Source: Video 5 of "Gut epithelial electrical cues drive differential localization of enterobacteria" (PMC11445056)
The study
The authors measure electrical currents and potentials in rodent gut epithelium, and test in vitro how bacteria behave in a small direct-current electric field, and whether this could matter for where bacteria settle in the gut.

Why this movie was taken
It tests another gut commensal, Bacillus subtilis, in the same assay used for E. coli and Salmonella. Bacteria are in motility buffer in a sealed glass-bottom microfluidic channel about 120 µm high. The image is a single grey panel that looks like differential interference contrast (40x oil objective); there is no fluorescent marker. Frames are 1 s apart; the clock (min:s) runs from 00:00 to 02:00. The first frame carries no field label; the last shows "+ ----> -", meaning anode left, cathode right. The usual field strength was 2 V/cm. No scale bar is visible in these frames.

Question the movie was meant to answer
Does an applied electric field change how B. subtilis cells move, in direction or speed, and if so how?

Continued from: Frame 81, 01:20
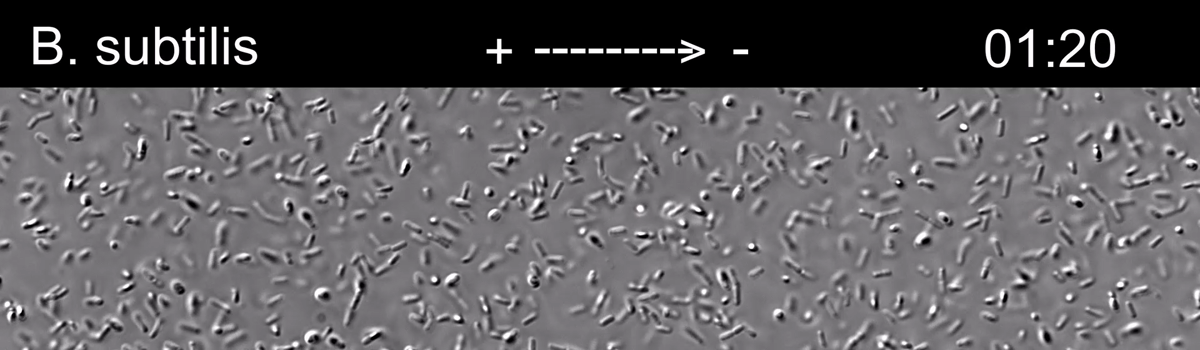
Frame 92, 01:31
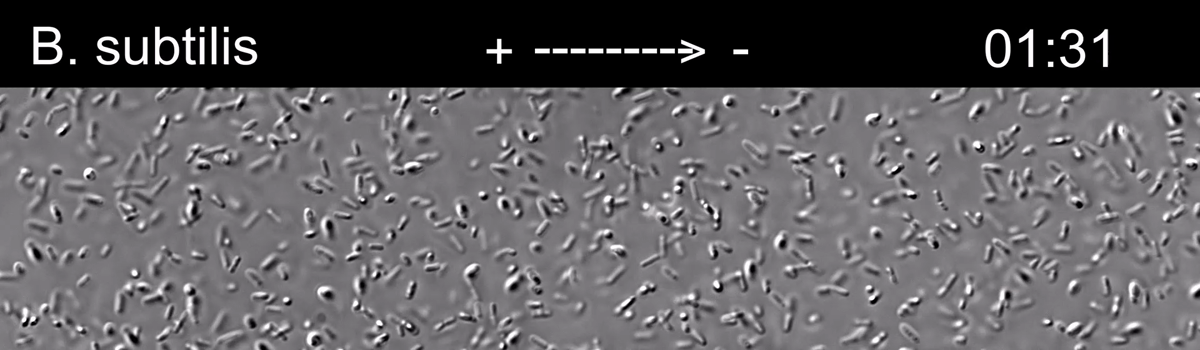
Thirty seconds after the field label, the free cells continue their slow shared drift toward the cathode, about 0.035 body length per second, with no alignment. One slow cell shows the bias unusually clearly. A joined pair, probably unseparated daughters, creeps toward the cathode throughout, covering about its own length in 11 seconds with little sideways motion, which is more than the average cell, so diffusion or weak propulsion probably added to the flow. It also settles from oblique to nearly along the field. Several compact bodies close by stay fixed, so the stage is not moving.

Its neighbours vary, as random steps larger than the drift would make them. A jointed chain shifts less than its length toward the cathode, then stops while turning steeply away from the field axis. A tilting compact body, if correctly linked, moves a similar distance toward the anode. The average over hundreds of cells supports a shared current, most simply weak electroosmotic flow exceeding electrophoresis. No aligning torque is evident, and steering of any fast swimmers is still unresolved.

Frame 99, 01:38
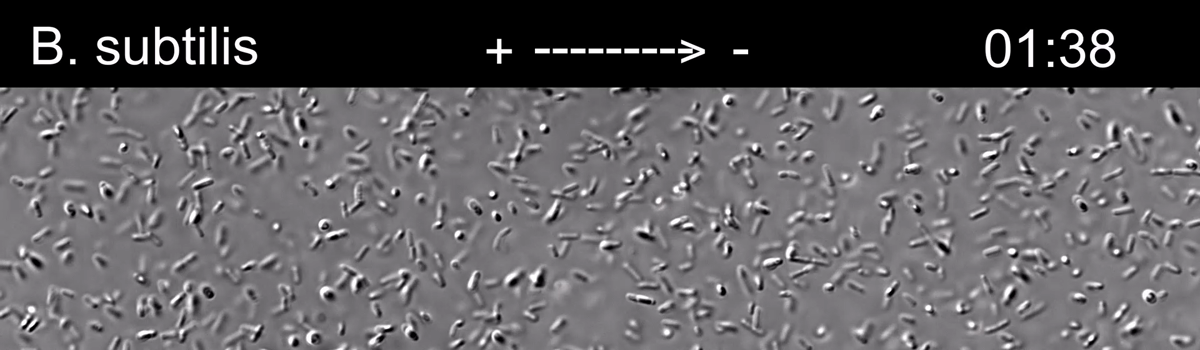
Thirty-seven seconds after the field label, the free cells still drift toward the cathode at about 0.03 body length per second, without shared alignment. The joined pair followed at 01:31 continues that way by rather more than half its length, but unevenly, and it now also drifts almost as far across the field. By 01:38 it looks shortened, probably because it is tilting out of focus, so its earlier settling along the field did not last.

A compact body beside it, if correctly linked, moves about a body length the same way, mostly between 01:33 and 01:36. Larger compact bodies nearby stay fixed. Both cells outrun the average, so diffusion, or coupling between close neighbours, probably adds to a weak shared current. Electroosmotic flow slightly outrunning electrophoresis would explain that current.

A chain probably turns from oblique to along the field by 01:37–01:38, whereas a rod beside a fixed body stays steep to the field throughout. No common aligning torque is evident, and bias among any fast swimmers remains unresolved.

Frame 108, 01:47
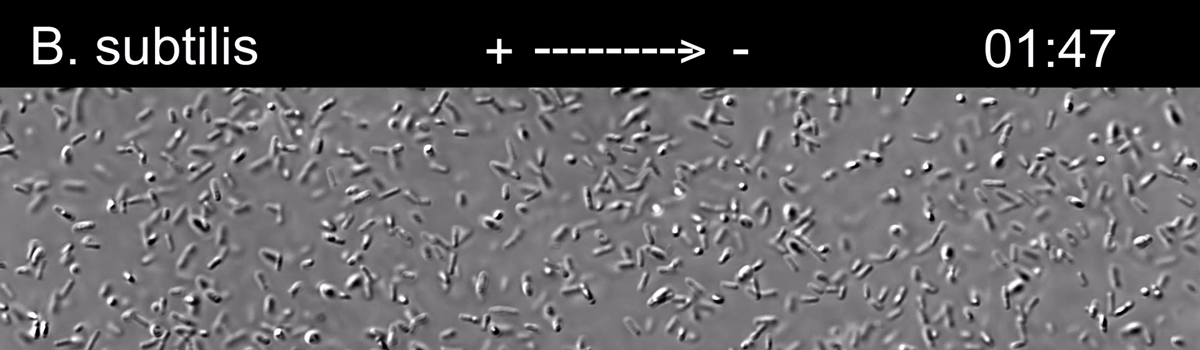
Forty-six seconds after the field label, the free cells still drift toward the cathode at about 0.03 body length per second, with no shared alignment.

The few slow cells that can be followed by eye hide this. The compact body beside the joined pair, if correctly linked, edges toward the cathode until 01:42, then returns, ending with little net gain. The pair, also tentatively linked, barely advances along the field and moves about a body length across it. Over nine seconds diffusion still moves a cell further than the drift does, so such returns are expected within a steady current, and the earlier fast creep of these two cells was probably drift plus chance. Larger bodies nearby stay fixed.

Orientation wanders too. The chain that lay along the field at 01:38 is probably the one that becomes oblique by 01:42, nearly realigns at 01:44, then tilts again. A compact rod turns along the field by 01:44–01:46, then back, almost in place. Neither holds its alignment, so any electrical torque is weak compared with thermal motion or flagellar pushing. Subtle bias in any fast swimmers remains untested.

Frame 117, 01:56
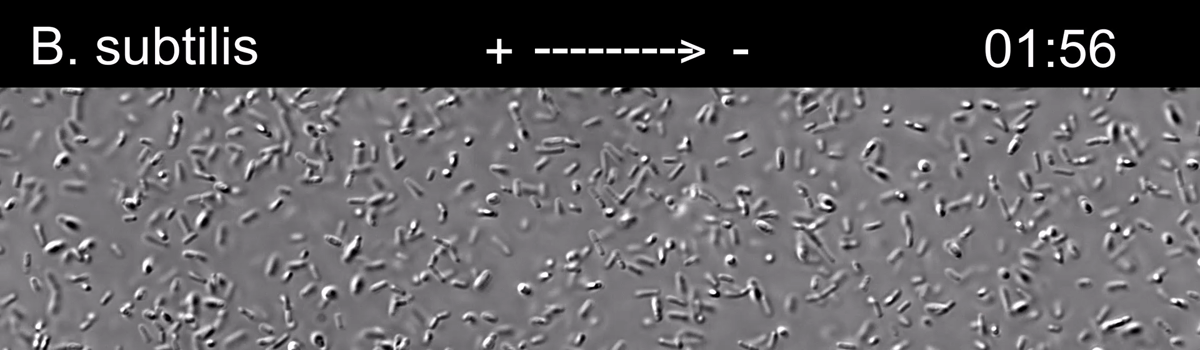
Fifty-five seconds after the field label, the free cells are still carried toward the cathode, at about 0.03 body length per second, with no shared alignment. The slow cells that can be followed agree with it this time. Of two tilting compact bodies, one creeps a little over a body length that way in nine seconds and the other about two-thirds of a length, both with little backtracking. They move in opposite directions across the field, as random wandering would add. Two more, tentatively linked, waver but end slightly cathode-side. Larger defocused bodies stay fixed, so the stage is steady.

The two clearest cells move faster than the average, so chance helped them, but the shared part is not chance: cells followed for about half a minute under the field gain roughly one body length toward the cathode, and most of them end cathode-side. Electroosmosis slightly exceeding electrophoresis would fit.

A jointed chain near the cathode-side edge, traceable from about 01:52, remains steep to the field, giving no sign of strong electrical torque. Bias among any fast swimmers remains unresolved.

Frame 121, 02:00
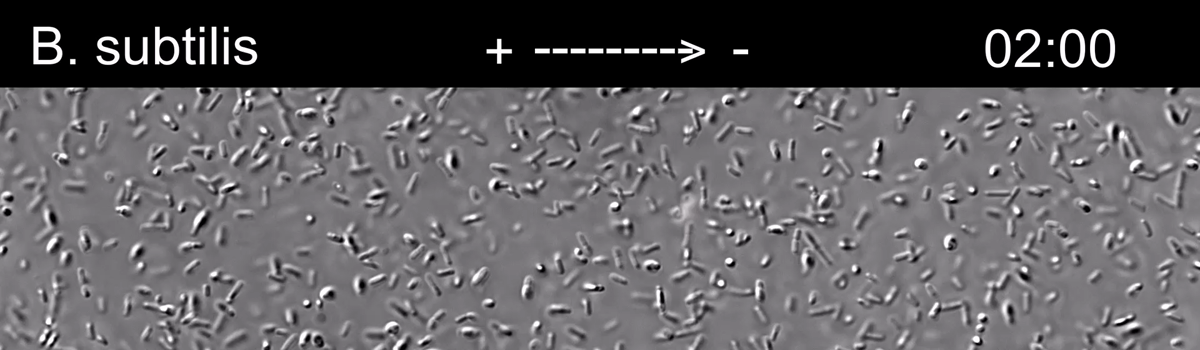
The shared drift toward the cathode stops in the last four seconds, although the field label stays on. The mean displacement of the free cells falls from 01:56 and turns weakly toward the anode from 01:58 to 02:00, by about 0.04 body length per second. Larger bodies nearby stay fixed, so the stage is not slipping. The current was probably switched off, about a minute after it came on, with a brief backflow in the closed channel; the frames do not report the current, and a reversed field is another possibility.

Single cells agree loosely: one compact body rounds up and still shifts about half a body length toward the cathode, but at least two others waver and end level with their starts or slightly anode-side. The jointed chain rocks through upright by roughly 40 degrees while its centre hardly moves, staying nearly perpendicular to the field axis, as chains did at baseline.

Overall, B. subtilis under this field shows a weak, prompt drift toward the cathode without alignment and without a visible change in how far cells step each second. Most tracked cells move by diffusion, so a passive flow explains the drift more simply than steering. Modest bias among any fast swimmers could still escape 1-s sampling.

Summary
B. subtilis swims by turning flagella with ion-driven motors, and changes in motor rotation give new headings. A field could also move charged cells by electrophoresis, carry them with electroosmotic flow, or bias swimming. From 00:00 to about 00:58, without a field, the suspension was mixed and disordered. Most free rods shifted by about a quarter of a body length per second in random directions, as diffusion would move them, so most were probably not swimming. Others stayed fixed or tilted in place, and joined rods rocked about nearly fixed centres, notably at 00:34–00:52.

The label appeared at 01:01. From 00:58–01:00 until about 01:56, the free cells drifted together toward the cathode by about 0.03–0.05 body length per second, two to three body lengths over the minute. Headings stayed disordered. At 01:58–02:00, with the label still on, the drift had stopped and turned slightly anode-ward, probably because the current was off. Chains and rods sometimes lay along the field but did not hold that pose.

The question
The movie answers partly. Direction changes weakly: on average free cells move toward the cathode under the field, about two thirds of tracked cells at any time against half before it. Cells followed for about half a minute gain about one body length, 85% of them cathode-side, against 55% at baseline. The bias is present in every stretch from 01:02 to 01:56 and across the whole field, but each cell's random steps are larger, so it cannot be seen reliably in single cells. The spread of the one-second steps does not change, so the slow majority does not become more or less vigorous. Orientation does not change either. Whether this is steering is not shown: most tracked cells diffuse, and a prompt drift that stops or reverses within seconds suits passive transport. In this study's other movies, beads also drift toward the cathode and reverse with the field, which supports flow, whereas free flagellin-mutant Salmonella show no clear drift. Swimming speed is not answered, because fast swimmers, probably a minority if present, cannot be linked between frames 1 s apart. Faster imaging with field reversal and a non-motile B. subtilis strain would be needed.

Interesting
First, the drift is slow and cathode-ward, although negatively charged cells should be pulled toward the anode. Electroosmotic flow may slightly outrun electrophoresis at this depth. Confidence is high for the drift, moderate for flow as its cause, low for near-cancellation. Non-motile cells and neutral beads could be tracked at several heights, with the field reversed.

Second, joined rods rocked and reversed without travelling far, before and after the label. They may be unseparated daughters held near the surface, moved by thermal motion, intermittent flagellar torque or contact with neighbours. I am confident of the rocking, unsure of its cause. Fast imaging of stained flagella, with a paralysed-motor mutant at low density, could separate these.

Third, most cells seem not to swim in a species that can. They could be in the SigD-low, non-motile state known in B. subtilis (PMC13277317), though that state is mostly chained and most rods here are single, or their flagella may have been lost or their motors idled in handling or in buffer. Confidence is moderate that most do not swim, low for any cause. A flagellin-promoter reporter combined with fast single-cell tracking would test it. If so, the assay tested passive transport more than galvanotaxis in this species.

